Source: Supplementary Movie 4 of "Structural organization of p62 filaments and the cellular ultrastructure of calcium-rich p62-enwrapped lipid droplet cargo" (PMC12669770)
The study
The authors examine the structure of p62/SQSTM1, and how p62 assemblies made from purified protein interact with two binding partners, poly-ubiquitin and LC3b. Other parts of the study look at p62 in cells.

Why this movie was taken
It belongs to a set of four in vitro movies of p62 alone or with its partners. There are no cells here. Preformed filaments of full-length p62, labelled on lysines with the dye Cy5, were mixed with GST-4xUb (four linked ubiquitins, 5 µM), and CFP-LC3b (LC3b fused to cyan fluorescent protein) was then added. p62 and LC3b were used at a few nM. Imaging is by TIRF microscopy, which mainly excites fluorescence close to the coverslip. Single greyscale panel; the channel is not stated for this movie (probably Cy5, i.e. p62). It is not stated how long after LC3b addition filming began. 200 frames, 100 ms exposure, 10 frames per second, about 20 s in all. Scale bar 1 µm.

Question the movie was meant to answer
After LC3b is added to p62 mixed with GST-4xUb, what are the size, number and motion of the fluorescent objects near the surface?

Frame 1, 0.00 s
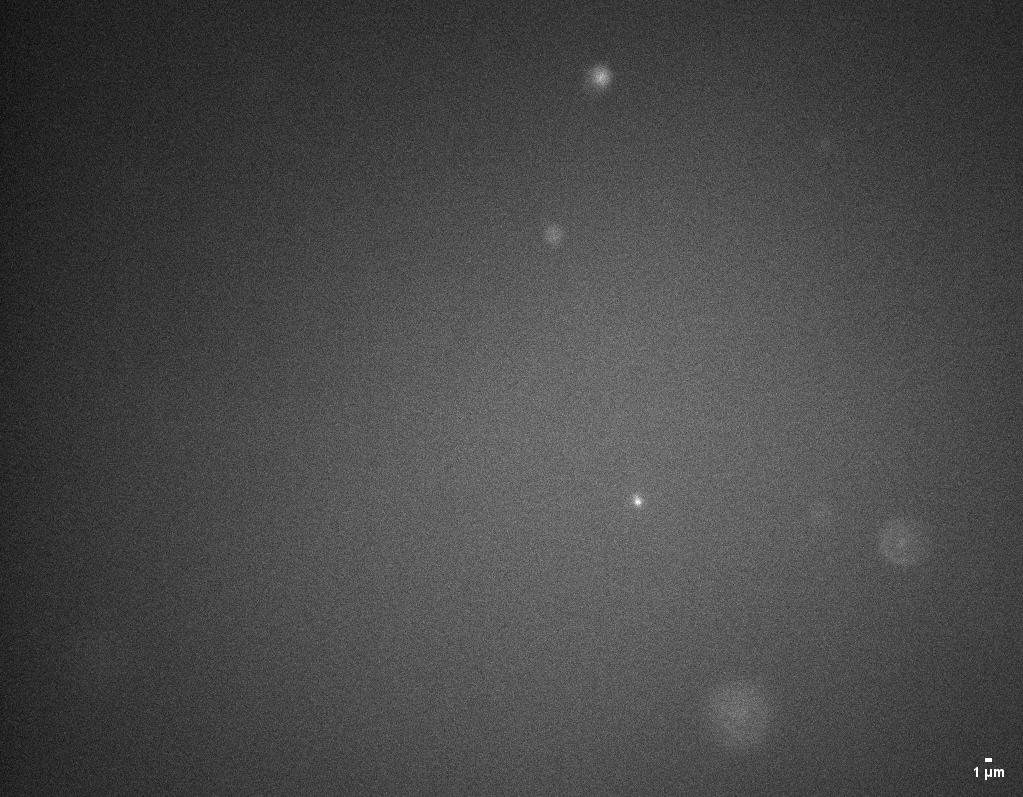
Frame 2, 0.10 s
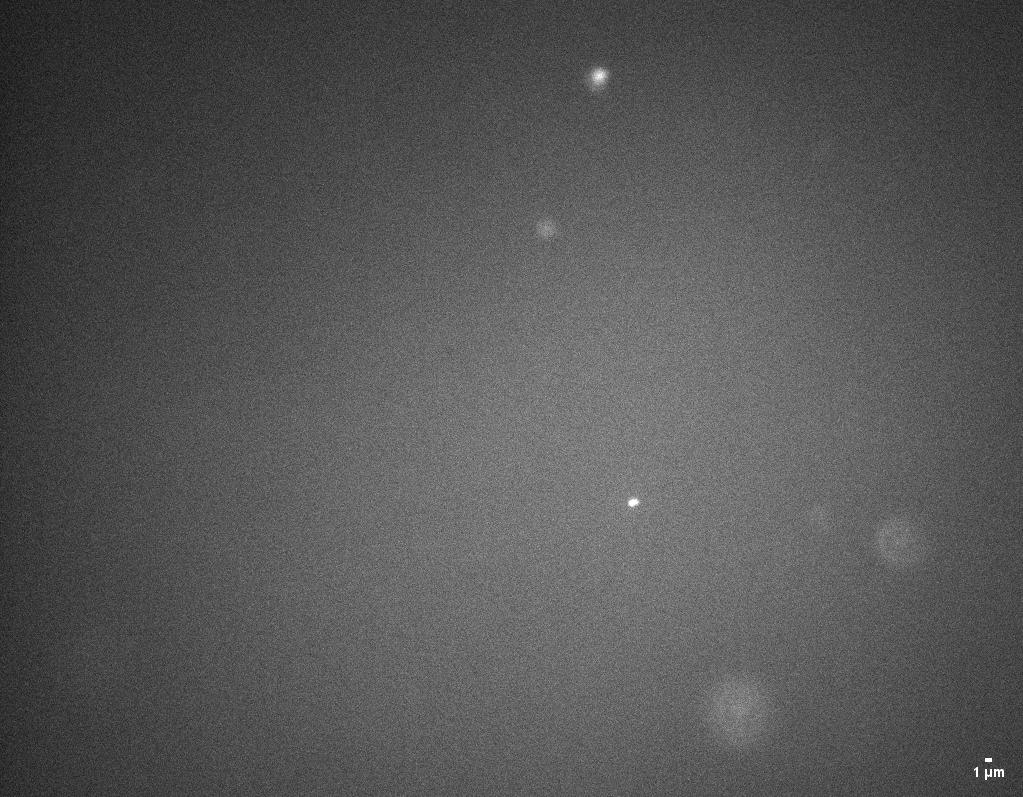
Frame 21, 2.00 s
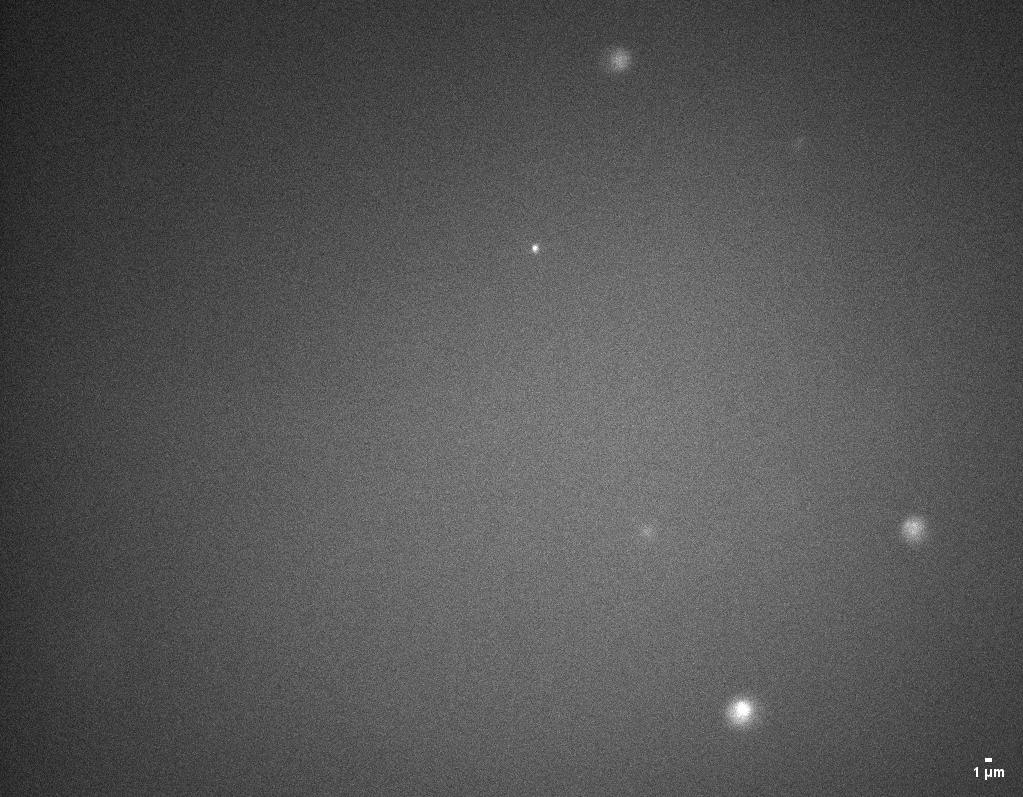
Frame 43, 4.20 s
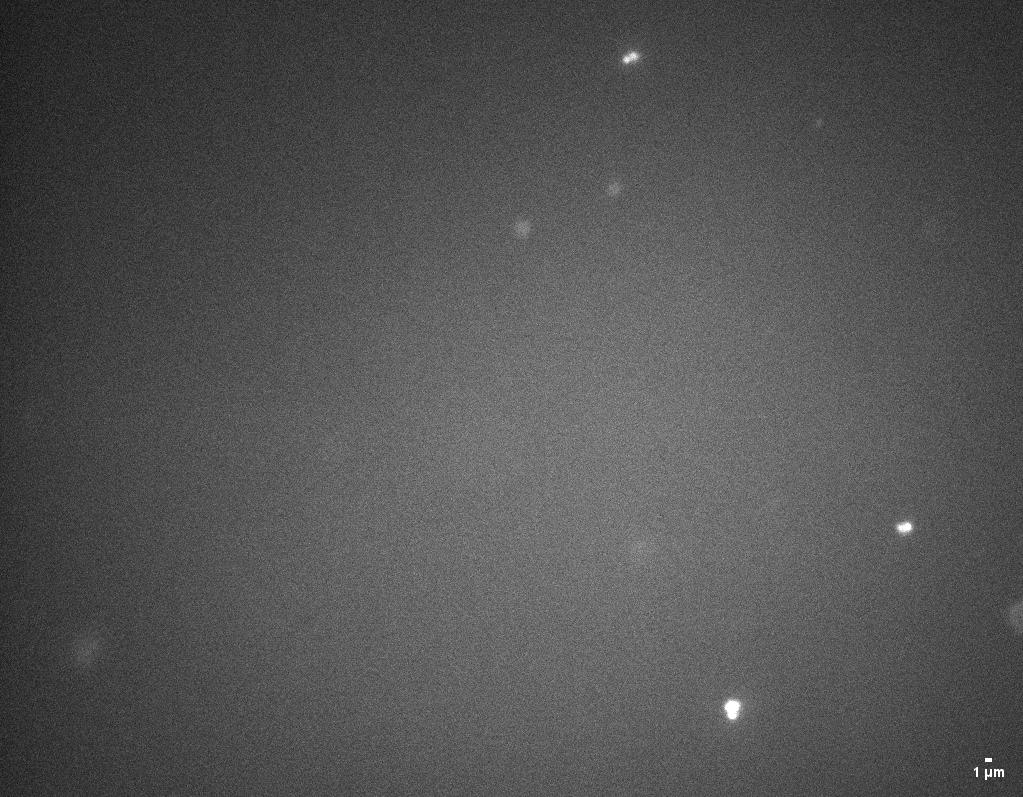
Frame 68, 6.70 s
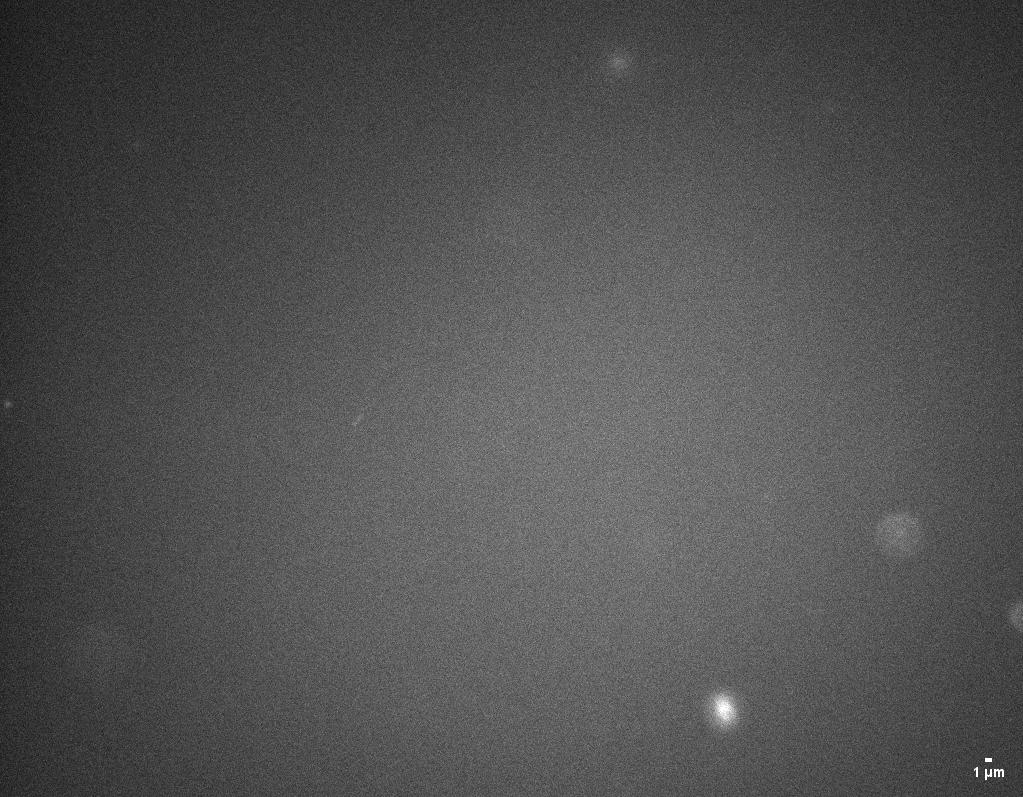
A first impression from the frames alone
Small, mobile p62 pieces at an LC3b dose that looks too low for simple LIR competition. Frames show only separate, mobile assemblies from the first frame and no large mass. The background gives p62 and LC3b at a few nM and GST-4xUb at 5 µM. LIR–LC3 binding is usually micromolar, so at equilibrium a few nM of monovalent LC3b should occupy very few LIRs, while the ubiquitin bridges are in roughly thousand-fold excess. If LC3b really loosened the clusters, it needs avidity, a dimerizing CFP tag, a few sensitive sites per cluster, or an allosteric effect on the filaments. Otherwise mixing shear, dilution, or the excess of ubiquitin (each UBA taken by a separate chain, so fewer bridges) may have made the small pieces. The cause is inference; the movie has no view before addition and no LC3b signal.

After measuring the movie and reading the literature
LC3b dose looks too low for simple competition
With LC3b present, 200 of 200 frames show only small drifting p62 clumps and no large mass, but the stated LC3b dose should fill under 5% of p62's LC3 sites by ordinary binding, and with one movie per condition and no before-and-after footage the movie cannot show that LC3b broke up larger clumps.

What cannot be tested comes first. No movie follows a mass while LC3b is added; no buffer, CFP-only or LIR-mutant control was found; each condition has one movie. The cause is therefore untested.

p62 forms filaments, and ubiquitin chains tie these into larger masses. The source paper says LC3b, which binds a short motif (LIR) in p62, breaks the masses into small mobile fragments. The first reader noticed that the LC3b dose looks too small for plain competition. The pixels bear out the description, and the arithmetic supports the doubt.

In 200 of 200 frames Movie 4 shows only separate, moving objects; 4 of 4 Movie 3 masses pasted into it are obvious. Fourteen track segments measure 0.8–2.15 µm at best focus and diffuse at 0.19–1.47 µm2/s. The single Movie 3 mass, without LC3b, is 5–6 µm and has about 18-fold lower diffusion. All 14 segments are slower than the three filament tracks of Movie 1, which suggests residual clustering; against this, only 6 of 14 are wider than those filaments and brightness is similar. The brightest clump was not seen to divide.

The LIR binds LC3B with a Kd near 1.5 µM. At equal concentrations of 3–10 nM, simple binding fills 0.2–0.7% of sites. Methods say a few nM, but Fig. 2 gives 1:65:1, implying about 77 nM; even that gives under 5%. The nearest earlier work, PMC5830917, used 20 µM LC3B to slow cluster growth through the LIR, and preformed clusters given 1 µM LC3B recruited it and were imaged as clusters. Free LC3B gains no avidity from p62 oligomers.

Several escapes remain. CFP-LC3B was made as a GST fusion with no tag removal described, so it may be a dimer (inference). A few load-bearing LIRs might matter. Selection matters too: Movie 3 is one cropped object, and the two EM condensates shown without LC3b are about 0.5–1 µm, like Movie 4 clumps. Shear and dilution are uncontrolled. Ubiquitin excess alone is unlikely, since the same stated dose made the mass. In favour of LC3b are the paired EM and the stated N = 3; Movie 2 could not be converted to occupancy.

I judge a mixture of an LC3b effect, of undocumented dose or valency, with sampling or handling most likely (55%). The fragments are in the source paper and LC3B inhibition is known; what is left is the dose mismatch, a calculation. It calls for controls; it is not evidence of a new mechanism.

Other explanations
1. LC3b alone dispersed the clusters (GST-CFP-LC3b dimer, a few critical sites, or masking the cluster-promoting LIR). About 25%. For: Fig. 2h/i, N = 3; LIR mutation weakens clustering. Against: dose; no controls found.

2. Selection and size heterogeneity alone. About 10%, likely a contributor. For: Movie 3 is one mass in a cropped field (303 x 271 px vs 1023 x 797), while the two Fig. 2h condensates without LC3b are only about 0.5–1 µm, like the Movie 4 clumps. Against: the paired EM differs; no mass in 200 of 200 Movie 4 frames.

3. Mixing shear or dilution on adding LC3b. About 8%. For: addition volume and handling not found in Methods. Against: no direct evidence.

4. Ubiquitin excess capping UBAs. About 2% alone. For: free ubiquitin chains inhibit clustering and linear chains partly disrupt p62 oligomers. Against: the stated 5 µM also applies to the Movie 3 mass.

5. Focus, drift or display artefact. Under 1%. Objects defocus singly and 4 of 4 injected masses are detected.

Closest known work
Nearest: PMC5830917 (opened), Zaffagnini 2018, EMBO J. Same: p62 filaments cross-linked by GST-4xUb; LC3B reduces number and size of clusters and slows growth, LIR-dependently; free ubiquitin chains also inhibit. Differs: 2 µM p62, 20 µM LC3B, inhibition of formation or growth; preformed clusters given 1 µM GFP-LC3B recruit it, with no dissolution reported in the passages read. Left as new: only the mismatch between the nM dose and the claimed dissolution of preformed condensates, as a calculation.

- PMC4684078 (opened), Wurzer 2015, eLife. Avidity for clustered LC3B, no higher affinity for free LC3B; linear ubiquitin chains partly disrupt p62 oligomers.
- PMC5538626 (opened). LC3B:p62-LIR Kd about 1.5 µM; affinity only.
- PMC5939046 (opened). LC3 recruited into p62 bodies.
- PMC8410870 (opened). TAX1BP1 lowers condensate number, probably by competing for GST-4xUb; a different competitor.
- PMC12669770 (source, opened). Reports the fragments; no dose discussion against LIR affinity found.

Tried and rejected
- A large mass present but missed or defocused: rejected, 4 of 4 injections detected, 200 of 200 native frames below them.
- That all Movie 4 objects are clusters larger than filaments: narrowed. 14 of 14 segments are slower, but only 6 of 14 wider than the widest of 3 filament tracks, and brightness per detection is similar.
- Dissolution within the movie: not seen for the brightest clump, whose dimming goes with defocus.
- Comparing raw grey values between movies: rejected; noise-scaled values are rough only.
- A check diffusion values for Movies 1 and 3 assumed 10 fps; corrected with Methods rates.
- Using Movie 2 to estimate LC3b occupancy: not possible.
- A flat thousand-fold ubiquitin excess: not secure, Fig. 2 says 65-fold.

